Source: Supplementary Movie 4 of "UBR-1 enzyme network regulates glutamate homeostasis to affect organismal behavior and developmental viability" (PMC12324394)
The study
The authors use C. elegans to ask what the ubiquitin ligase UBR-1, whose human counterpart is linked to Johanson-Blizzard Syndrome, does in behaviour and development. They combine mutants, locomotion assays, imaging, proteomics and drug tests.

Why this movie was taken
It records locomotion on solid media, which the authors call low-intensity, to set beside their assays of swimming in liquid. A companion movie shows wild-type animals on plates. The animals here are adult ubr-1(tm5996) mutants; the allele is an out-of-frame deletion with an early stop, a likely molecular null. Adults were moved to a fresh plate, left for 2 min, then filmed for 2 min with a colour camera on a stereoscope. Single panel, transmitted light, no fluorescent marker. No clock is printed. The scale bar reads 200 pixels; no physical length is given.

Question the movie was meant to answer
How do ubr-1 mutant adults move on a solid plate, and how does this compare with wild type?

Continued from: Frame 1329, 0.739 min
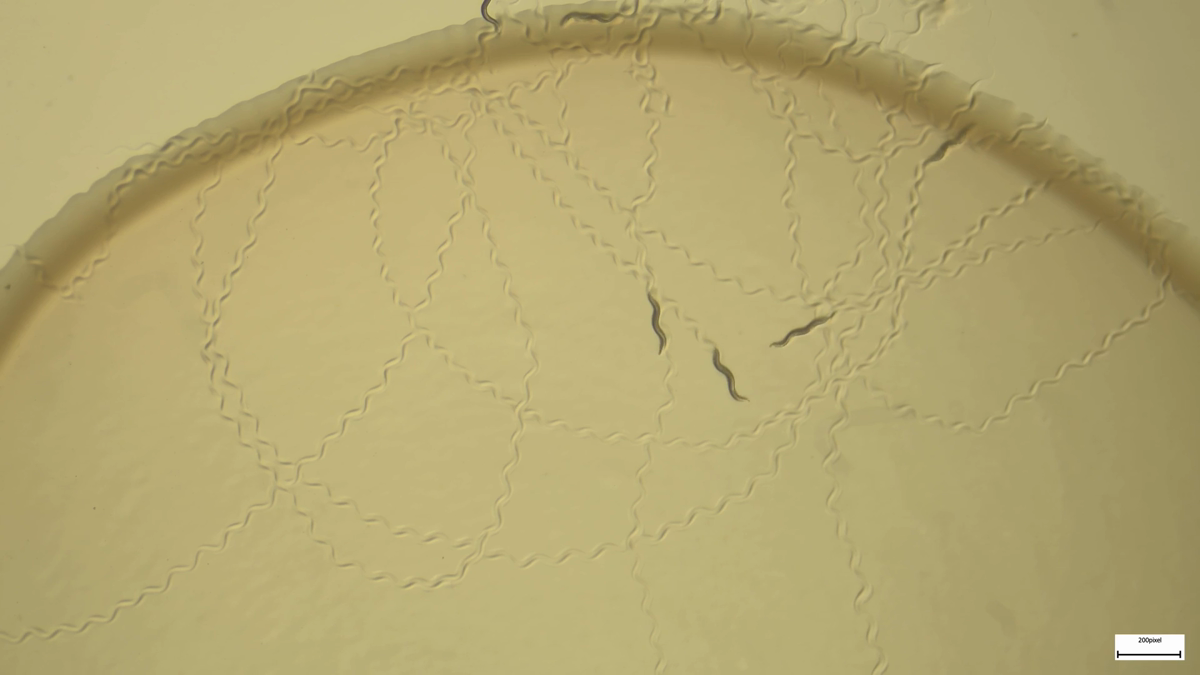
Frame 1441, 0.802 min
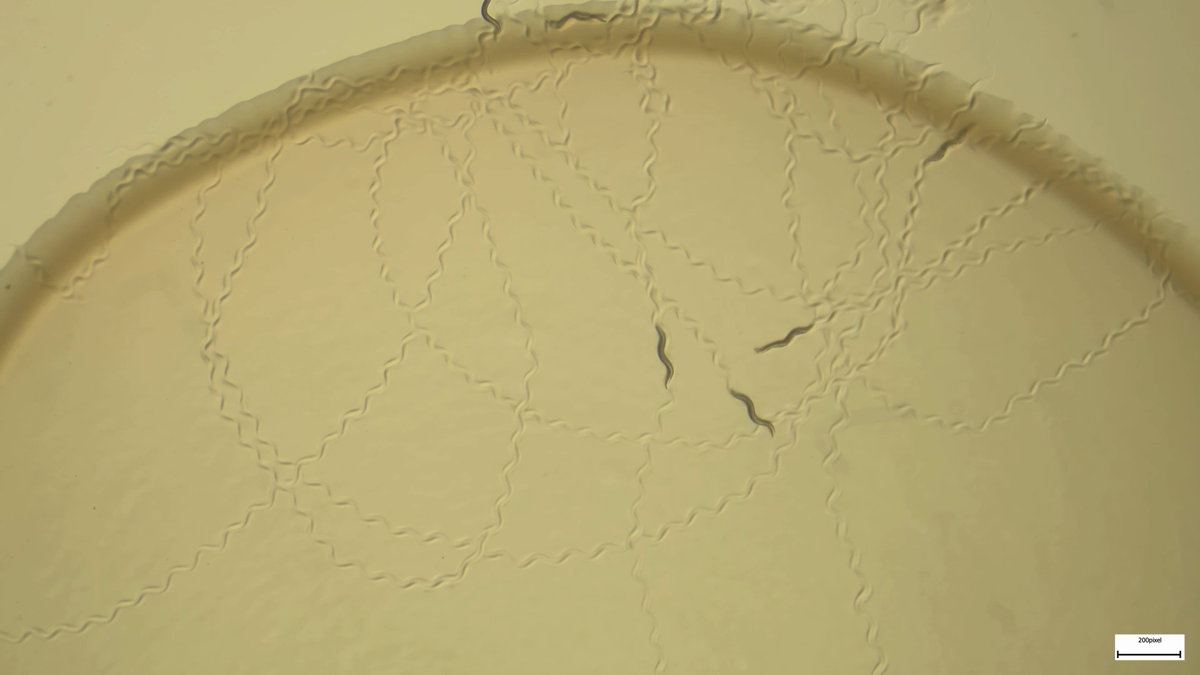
The forward motor programme continues in both travelling mutants, with no visible stop or reversal over these 3.8 s. The leader's front hooks aside, swings back and hooks again in about 2.8 s, repeating its rhythm, as its rear advances about as far as its front, roughly 0.6 body length. Head bending and body propulsion therefore remain coupled as it crosses an older track and nears another. The follower gains only about half a body length along its older track, so the groove still gives no obvious speed advantage.

The lower slow adult now covers roughly a quarter of a body length, slightly more than before, and its rear keeps up with its front. Its bends are producing net thrust, suggesting that forward drive fluctuates, as expected for a changing behavioural state, although variable mutant drive could do the same. The upper adult reshapes slightly at the rim with almost no travel. The outer-rim adult creeps another fifth of a body length along the ridge. The same end has led since this animal came into view, so the movement is probably forward crawling at a steady, low rate.

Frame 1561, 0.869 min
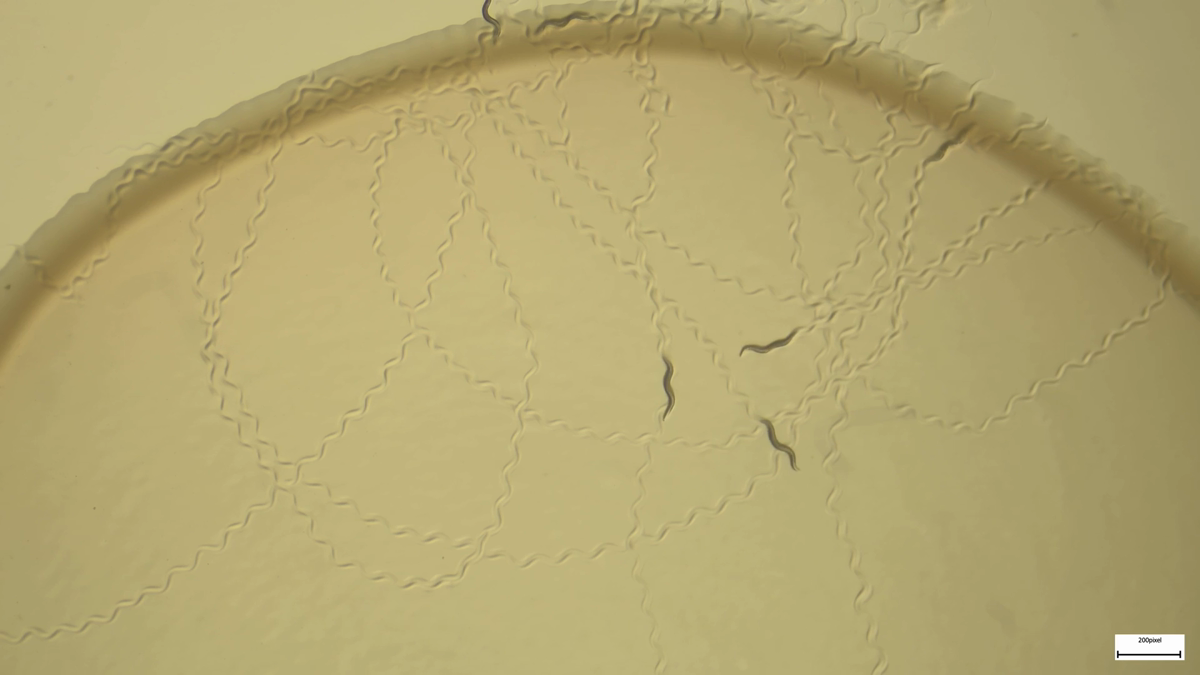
Forward drive holds in the leading mutant, which gains about 0.6 body length in 4 s, its rear keeping pace with its front. The leader's front sweeps aside and returns while it crosses the older tracks without turning along them, so meeting a groove need not redirect the head rhythm.

The follower gains about half a body length. It keeps the heading of the older track beneath it but cuts inside that track's next, wider bend, and the groove begins to show beside its front. Its head and neck muscles are therefore setting their own bends rather than being forced into the groove. Any guidance by the track is loose, and a shared heading by chance fits as well.

The lower slow adult again covers roughly a quarter of a body length, ending with a new hook at its front. Its modest increase in drive has therefore persisted, but without switching to the travelling gait. The upper adult barely changes at the rim. The outer-rim adult shifts another fifth of a body length along the ridge with alternating bends. No reversal is visible in the trackable animals.

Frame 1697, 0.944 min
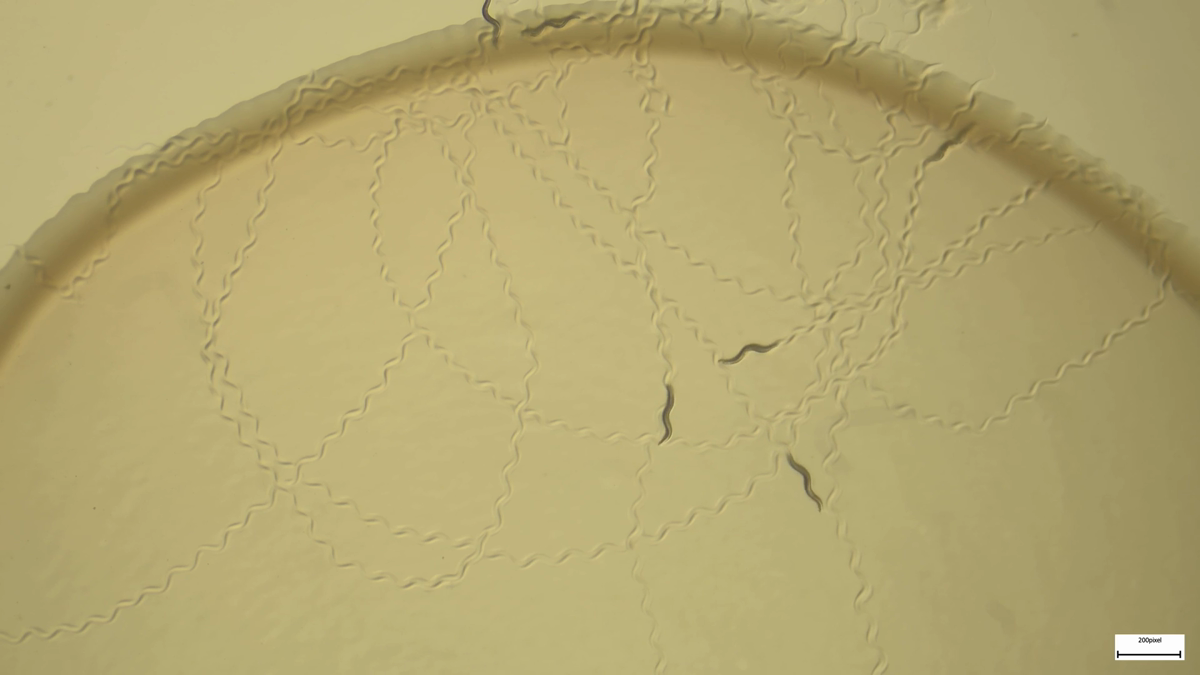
Forward drive now varies within individual mutants, so loss of UBR-1 does not lock an adult into one speed. Over 4.5 s the leader gains roughly two-thirds of a body length, its front still sweeping aside and back about every 3 s. The follower covers nearly a third of a body length in the first half of the interval, then nearly stops as its front reaches a transverse older track. Its head makes only a small sideways swing there and its bend cycle stretches, so the rhythm itself has probably slowed. It does not reverse, and its later slight advance shows forward drive persists. The track or odours on it may have prompted the slowdown, but a spontaneous pause fits too.

The lower slow adult instead advances steadily by about a third of a body length, its front hook opening as bends alternate along the body. It now nearly matches the follower, so my split into travelling and slow animals was too rigid. Such shifts favour changing behavioural state over fixed weakness, although unstable drive caused by the mutation remains possible. The upper adult barely shifts, and the outer-rim adult keeps creeping at its usual low rate.

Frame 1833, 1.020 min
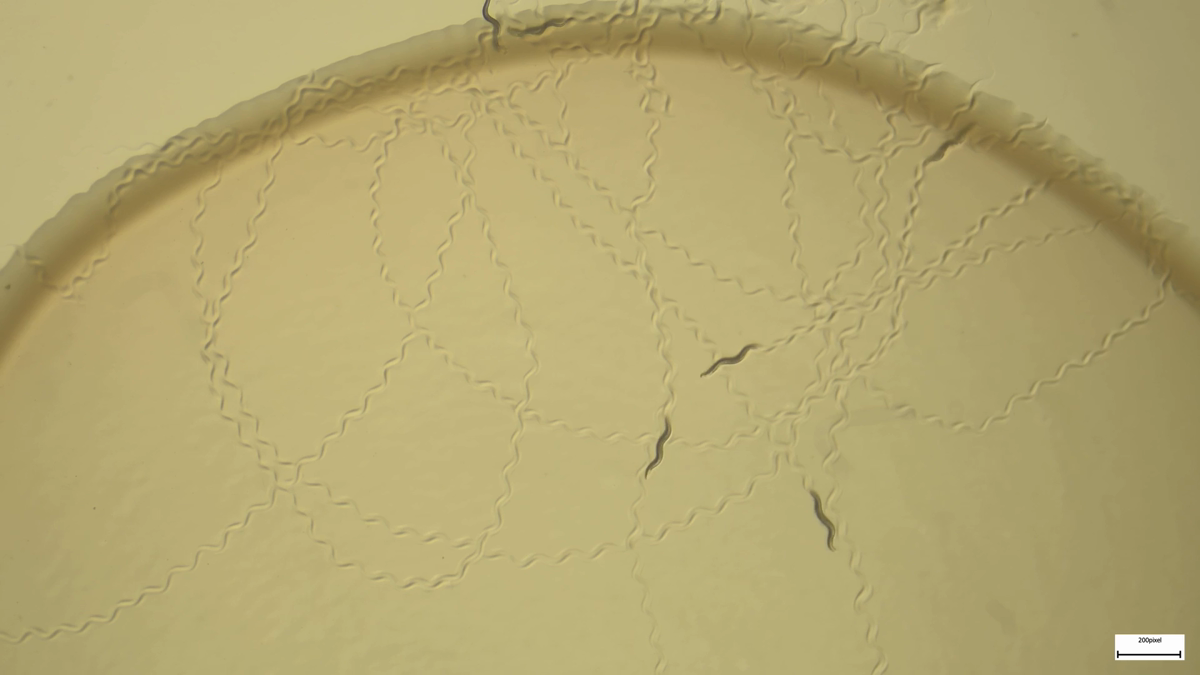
The follower's forward drive recovers, so its near-stop was a brief pause rather than muscle fatigue or circuit failure. It speeds up over the first 2 s, crosses the transverse older track and gains a little over half a body length in 4.6 s, its rear keeping up with its front. The track therefore did not block it, although it may have triggered the pause. In other work, AVB interneurons favour forward motion through B-type motor neurons, while AVA and A-type motor neurons drive reversals. This animal probably dipped and recovered in forward drive without engaging the reversal circuit.

The leader again covers about two-thirds of a body length as its front sweeps across and back. The lower slow adult holds its raised pace, about 0.35 body length with alternating bends, so the follower and this adult separate in speed again. The upper adult stays almost still at the rim. The outer-rim adult creeps about a fifth of a body length and its leading end closes on its neighbour. No trackable animal visibly reverses, leaving that phenotype untested.

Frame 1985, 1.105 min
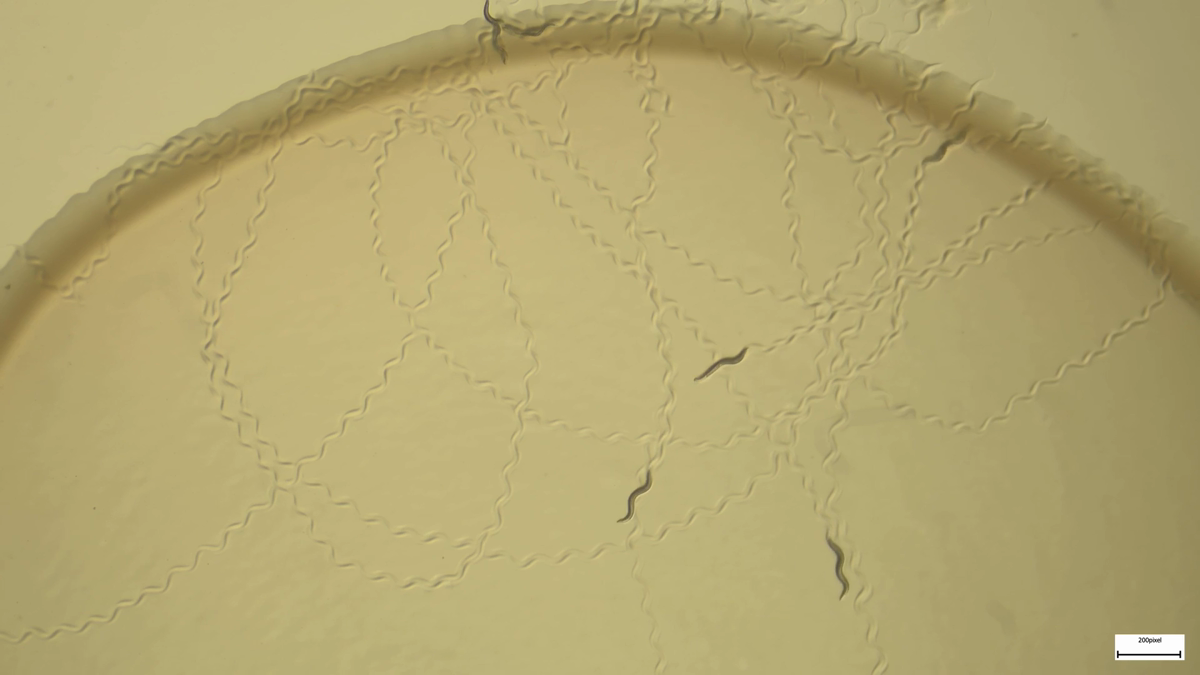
Forward drive now drops in one mutant while two others keep crawling. The lower slow adult does not hold its raised pace: it advances less than a fifth of a body length in about 3 s, then stops, holding its shallow bends for roughly the last 2 s. Bend propagation itself has probably paused, since wave activity with slipping would keep reshaping the body. It stops between older tracks, so a track is not needed to trigger a halt. A spontaneous dwelling-like pause fits, but so does unstable drive in the mutant.

The follower has fully recovered, and it gains about 0.8 body length in 5.1 s, slightly more than the leader. The follower's front hooks aside, swings back and hooks again in roughly 3 s, and its rear keeps pace, so head bending remains coupled to thrust with little slip. The leader runs close beside an older track at a similar speed.

At the outer rim the creeping adult brings its leading end up against its neighbour's flank and stalls there, as that neighbour extends slowly inward across the ridge. The contact is probably felt by touch neurons of both animals. The upper adult only reshapes slightly. Still no clear reversal appears.

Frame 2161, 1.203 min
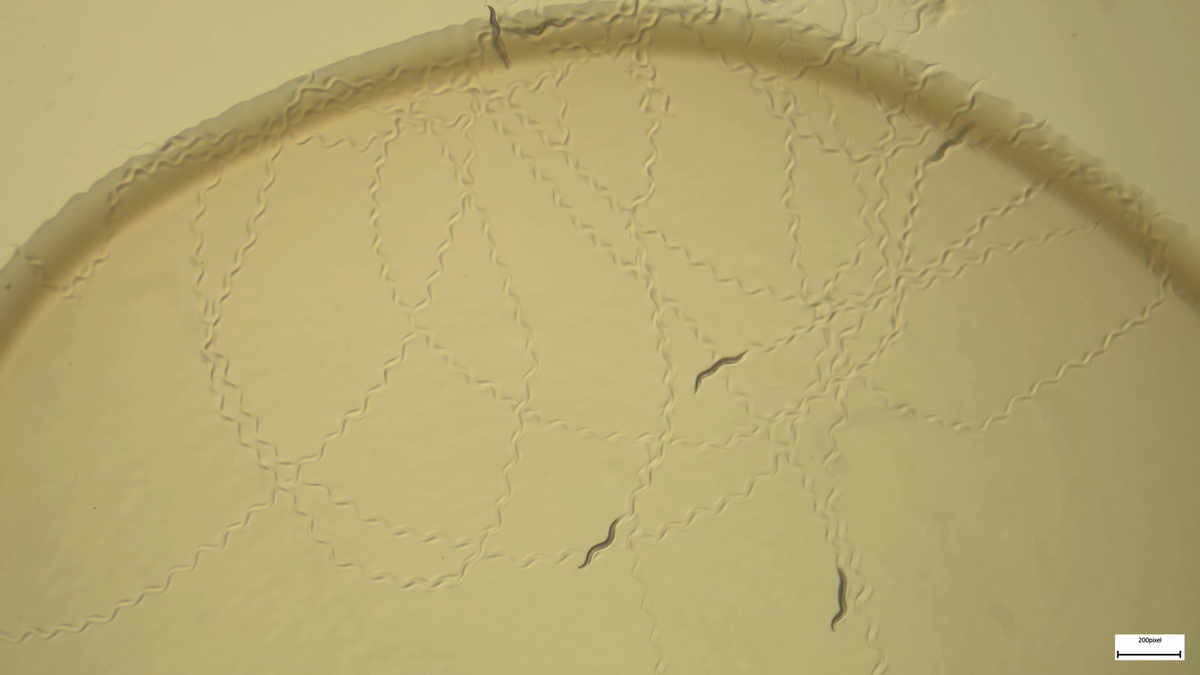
Reversal drive appears for the first time, in an outer-rim mutant. Its leading end had met its neighbour and stalled; in the last 3 s it backs away along the ridge by about 0.15 body length, its pointed rear moving first. The neighbour edges forward at about the same moment. A touch response is a likely trigger: in other work, nose and head touch recruit AVA and A-type motor neurons. The body keeps visible bends, but the front is partly hidden and the event is short, so stiffness cannot be judged.

Forward drive also falls in the leader, until now the steadiest mutant. It gains roughly 0.3 body length in the first 2 s, then only creeps, totalling about half a body length in 5.9 s. Its head cycle lengthens from about 3 to 4 s or more without backing up, so a slower rhythm probably accounts for the drop.

The lower slow adult holds still for about 3 s more, then its front bends aside and extends while the rear hardly moves. Restart thus begins at the leading end, probably through head and neck motor neurons. The follower gains about one body length at an even pace. These unsynchronised changes argue against a shared disturbance, though mutation-linked instability remains possible.

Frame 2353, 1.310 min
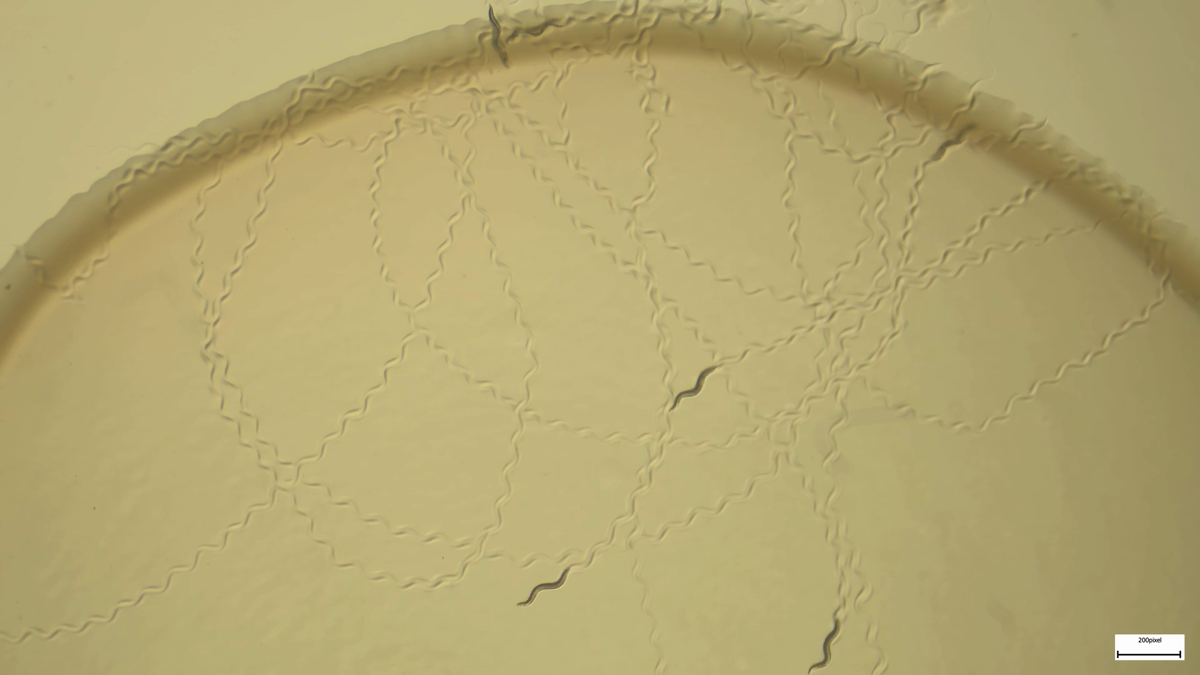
The paused mutant's motor circuit now completes its restart. Its front curls to the opposite side first, while the rear holds still for about 1 to 1.5 s. New bends then fill the body and the rear is drawn along, giving about half a body length in 6.4 s. Alternation therefore seems to be rebuilt from the front, as expected if head and neck bends are passed tailward from one motor unit to the next. Its front takes roughly twice as long per cycle as the follower's, so its lower speed comes at least partly from a slower rhythm.

The outer-rim adult ends its reversal about 2 s into the interval, having backed roughly a fifth of a body length in some 5 s. Its front has swung to a new side of the ridge, and it then inches forward again. Withdrawal, head reorientation and resumption follow in order, so this mutant can switch from reversal drive back to forward drive.

The leader also recovers from creeping, gaining about two-thirds of a body length without reversing. Its drop was another reversible dip, not fatigue. The follower covers about one body length, sweeping its front every 3 s or so, and crosses the older track without turning along it. Recovery without outside handling favours fluctuating drive over fixed weakness.

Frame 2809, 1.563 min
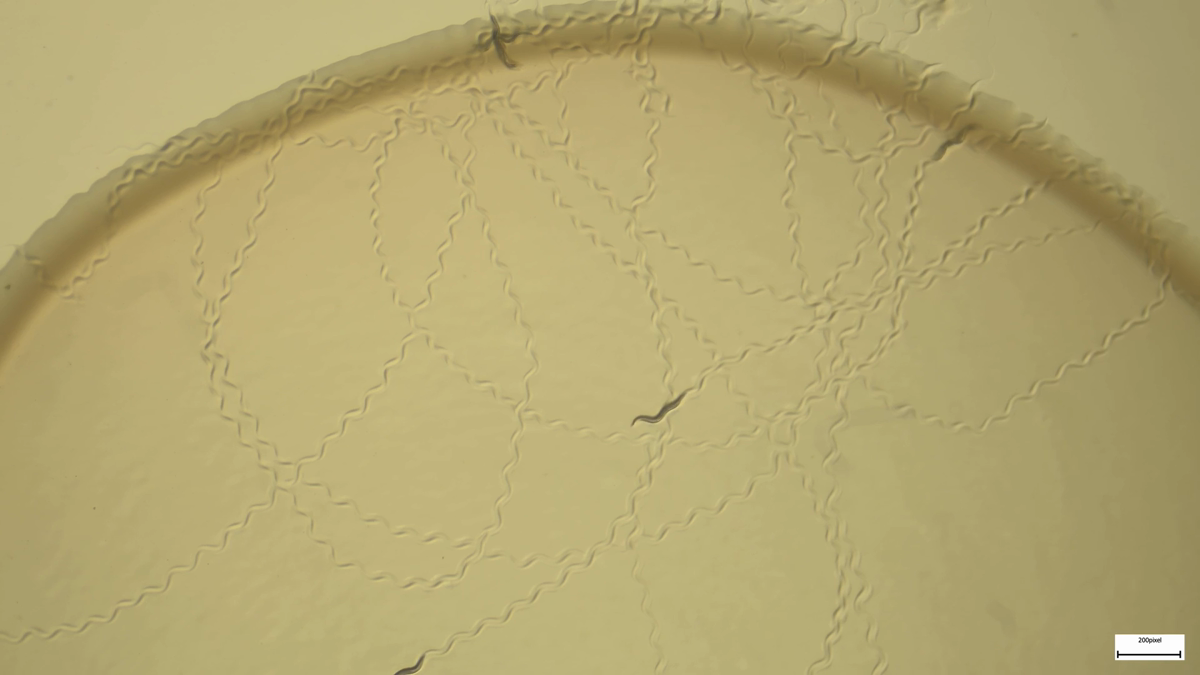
The slow mutant's restart only partly holds: its motor circuit keeps running, but drive dips again before rebuilding. After its earlier half body length in 6.4 s, this adult gains only about 0.6 in 15 s, mostly in the second half. Its S-shape first flattens to a nearly straight body that creeps. Its front then hooks aside onto a new heading, away from the older track it meets, and bends reappear as the rear speeds up. Weak bending gives little thrust, so low bend amplitude probably adds to the slow rhythm in limiting its speed. Head and neck motor neurons again probably lead the recovery.

The outer-rim adult that had backed away now crawls forward again. It meets its neighbour a second time and, instead of withdrawing, passes across it, so its front emerges on the far side after about half a body length of travel. Contact therefore need not evoke a reversal each time; habituation or a different contact point could explain this.

The follower keeps an even pace, roughly 2.3 body lengths, pressing a regular wavy trail before starting to leave the field. The leader has already crawled out, so the remaining animals now overrepresent low drive. The upper adult stays at the rim. No further reversal occurs.

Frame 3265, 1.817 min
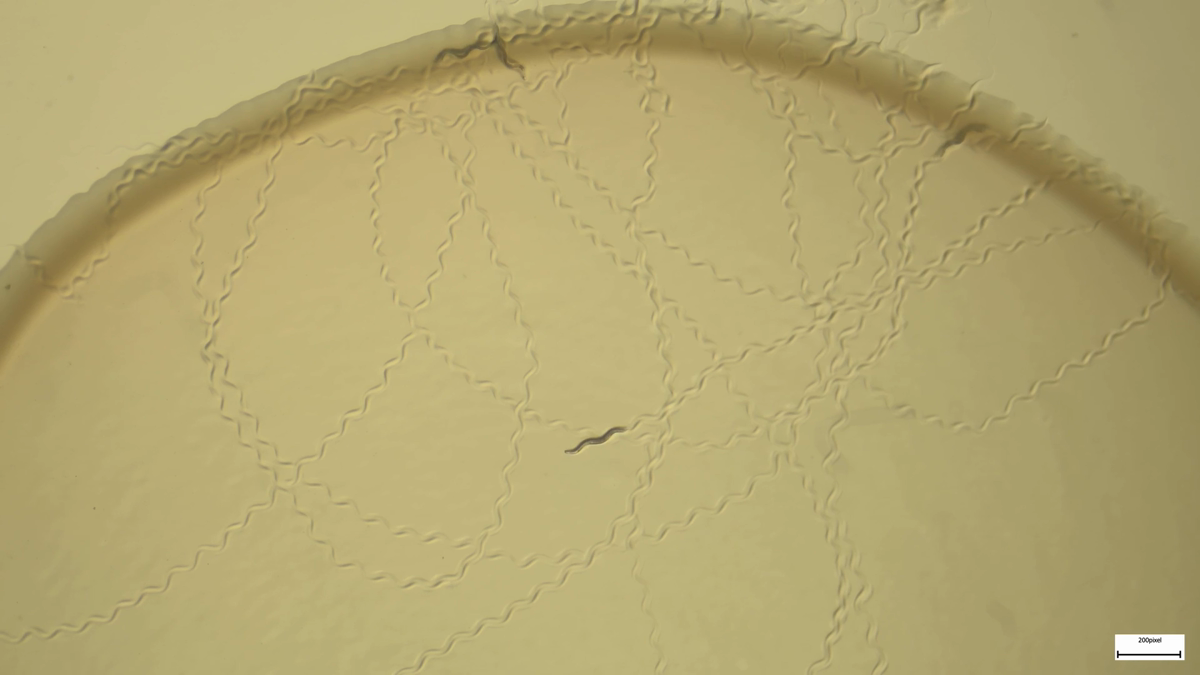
The slow mutant's forward drive rebuilds further, then eases without stopping. It gains roughly one body length in 15 s, nearly twice its previous distance, moving fastest from about 2.5 to 7.5 s and then at roughly half that pace. Front and rear speed up and slow together while the body keeps its S-shaped bends, so the whole motor chain probably stays coupled with little slip. This easing differs from its earlier dip, when the body flattened. A slower bend rhythm is therefore more likely than lost amplitude. It crosses the older track and keeps its new heading.

At the outer rim, the adult passing its neighbour keeps crawling along the ridge in the direction it has held for most of the film. Most of its body clears the crossing at a slow, even rate of about 0.04 body lengths per second, with alternating bends. The interrupting reversal has therefore left no lasting loss of forward drive. Its neighbour extends slightly further inward, and the upper adult only reshapes and shifts slightly. The follower has left the field, so the remaining sample leans further toward low drive.

